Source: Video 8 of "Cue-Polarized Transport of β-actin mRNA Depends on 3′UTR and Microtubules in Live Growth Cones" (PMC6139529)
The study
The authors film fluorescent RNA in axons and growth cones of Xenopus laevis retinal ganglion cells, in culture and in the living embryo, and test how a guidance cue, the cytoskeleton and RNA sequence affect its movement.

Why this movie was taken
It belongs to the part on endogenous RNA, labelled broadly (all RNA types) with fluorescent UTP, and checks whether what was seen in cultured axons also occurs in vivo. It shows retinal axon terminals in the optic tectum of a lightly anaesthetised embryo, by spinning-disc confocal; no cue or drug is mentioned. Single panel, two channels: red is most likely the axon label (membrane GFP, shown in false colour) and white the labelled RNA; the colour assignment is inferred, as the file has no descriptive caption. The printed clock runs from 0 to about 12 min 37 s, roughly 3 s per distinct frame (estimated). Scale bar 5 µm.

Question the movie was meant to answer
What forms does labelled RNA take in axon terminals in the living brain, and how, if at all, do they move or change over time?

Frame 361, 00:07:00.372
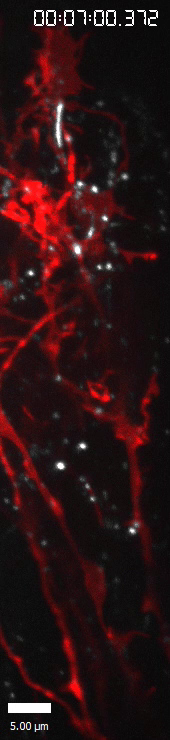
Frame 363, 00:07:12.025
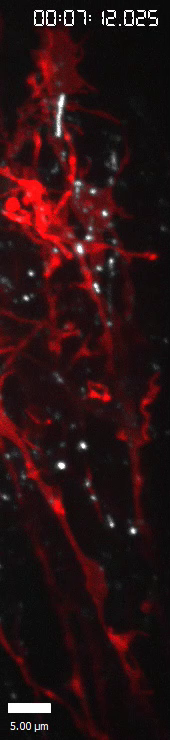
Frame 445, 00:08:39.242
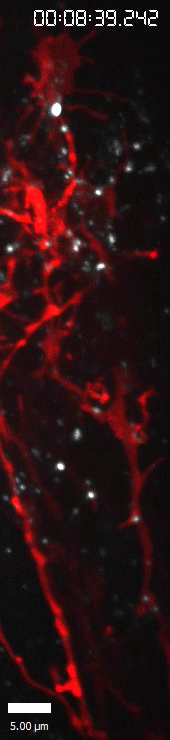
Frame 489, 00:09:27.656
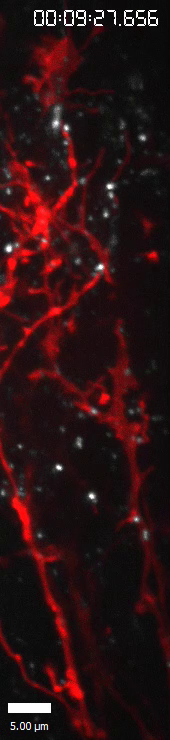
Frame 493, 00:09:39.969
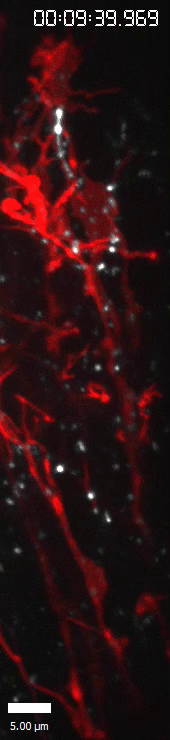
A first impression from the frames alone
The rod stretches and thins, then collapses from about 6.5 µm to under 2 µm within one image step, from both ends. The frames show the body straight, thin and lengthened by about 8:23-8:26, and a compact bright body by 8:33. The compact body sits inside the span the rod had occupied, slightly forward of its middle, so the front withdrew and the rear advanced by roughly 3-4 µm each. Total signal reportedly held nearly steady and neighbours barely moved. Inference: this fits release of tension in an elastic object, such as a membrane tubule pulled by opposing motors that let go. A fluid line of independent granules would not be expected to recoil together. Collapse from both ends suggests that both attachments yielded, or that the object retracted as a whole.

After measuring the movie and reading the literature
RNA rod in living axon shrinks to blob
In a living tadpole brain, one thread of labelled RNA lengthened by about a quarter, stayed long for some 20 seconds, then shrank to a bright blob within one 3-second image step; the paper already shows this condensation, and the movie cannot show whether it sprang back or was pulled, folded or tipped.

The tension reading cannot be tested in this file: it would need unclipped fast stacks with depth kept, a membrane marker, and severing or motor inhibition. What follows rests on one collapse of one RNA-labelled body (n = 1).

Retinal axons in the tadpole tectum carry occasional long RNA-labelled bodies that the authors call RNA worms. This one sits at a growth cone neck and, between 8:29.6 and 8:32.9, turns from a rod into a bright compact body.

The lengthening is seen. Length was 4.8-5.6 um at frames 375-417, reached 7.3 um in one step at 8:13, and stayed at 6.6-7.0 um for about 16-20 s. Signal over the whole object stayed level while clipped pixels fell, as if the same material were spread over more length; within a fixed threshold, however, the sum fell about 15%. It was not a steady pull: the rear extended backwards, then the body slid forward at nearly constant length. Thinning is below the optical limit.

The collapse is seen too, but is smaller than claimed: 6.7 to 2.5 um in one 3.2 s step, about 2 um in the next; the front moved 1.6 um and the rear 2.6 um. Registration shift was at most 0.1 px, and 14 puncta kept a median 98% of their peak, some only 81%. Steady total signal is not shown: the compact body is clipped and its displayed sum drops 30-40%; a fit ignoring clipped pixels gives 45-57 k against 53-56 k.

Does this mean released tension? It cannot be told. End speeds are lower bounds of 0.5-0.8 um/s, not above the body's transport speed, so elastic release is not required. Motor-driven shortening, rounding and crumpling fit as well. The session is a projected stack, so tipping on end is not strictly excluded. The stack was already drifting in depth before the collapse, until repositioned at 9:40, when two blobs with a beaded tail come into view; the division time is uncertain.

No clear second case was found in four other movies, only one of them sparse, and most detector hits were not viewed singly. This is weak evidence either way.

The source paper prints these two time points in Fig. 8A as 'instantaneous condensation and fission'. The nearest outside work is motor-linked reversible shortening of rod-shaped mitochondria (PMC6013701). What remains is a small addition: a measured lengthening before the condensation, and closure from both ends.

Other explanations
(1) End-on tipping, ~10%: session 3 is 3D-stack imaging (Fig. 8B; 1.5 um steps) shown as one image, so z is lost, and a shorter, brighter spot with lower displayed sum is what a projected tipped rod could give. Against, by inference: a 6.7 um body would have to stand up across about 4 planes in one 3.2 s step and stay up for ~30 s; fitted peak rise is ~4-6 fold (model-dependent). (2) Ends leaving the stack, ~5%: depth drift is real and already under way before the collapse (neighbour signal down ~23% from 417 to 435). Against: clipped pixels rise from 14 to 94 and puncta keep a median 98% of peak in that step, so loss of ends alone fails. (3) Crumpling or coiling, ~25%: S-bends are visible in session 2 frames supplied with the task; folds below ~0.5 um cannot be seen. (4) Light or anaesthesia stress as trigger: not excluded, no dark control. (5) Independent granules in a row: disfavoured because both ends came in together, not excluded.

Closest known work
Nearest: PMC6139529, the source (opened; passages and worm section): same body, same two time points, condensation named; no mechanics. Nearest outside it: PMC6013701 (opened, passages): rod-shaped mitochondria in Xenopus melanophores retract during retrograde runs with tips at different speeds, one example shortening ~30% and recovering, attributed to motor teams; differs in organelle, extent and abruptness. PMC5762872 (opened, passages): uncoupled mitochondria shorten to spheroids without fission within minutes; different organelle, slower, drug-induced. PMC11188082 (opened, passages): lysosomal tubules extended by one motor adaptor and retracted by another; attached tubules in other cells. PMC4021352 (opened, passages): motors proposed to give longitudinal tension to carriers; no RNA. PMC6333918 (opened, passages): RNA granules on endosomes in the same axons; no 'worm' passage found. PMC5563073 (opened, passages): Cy5-UTP RNA in tectal axons described as punctate, distinct from mito-GFP. Left as new: only the ~25-30% lengthening before condensation and the measured inward movement of both ends, in one event.

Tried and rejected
Frame splice, lateral shift or abrupt focus jump at 435-439: rejected; slow depth drift not rejected. Summed displayed signal as proof of conservation: rejected because of clipping; a censored fit gives 45-57 k. Collapse search without a signal-conservation condition: every hit had sum ratio 0.11-0.69, read as linking or overlap errors; repeated with the condition and the main movie as positive control, a sample of hits viewed. First script failed on an empty mask.

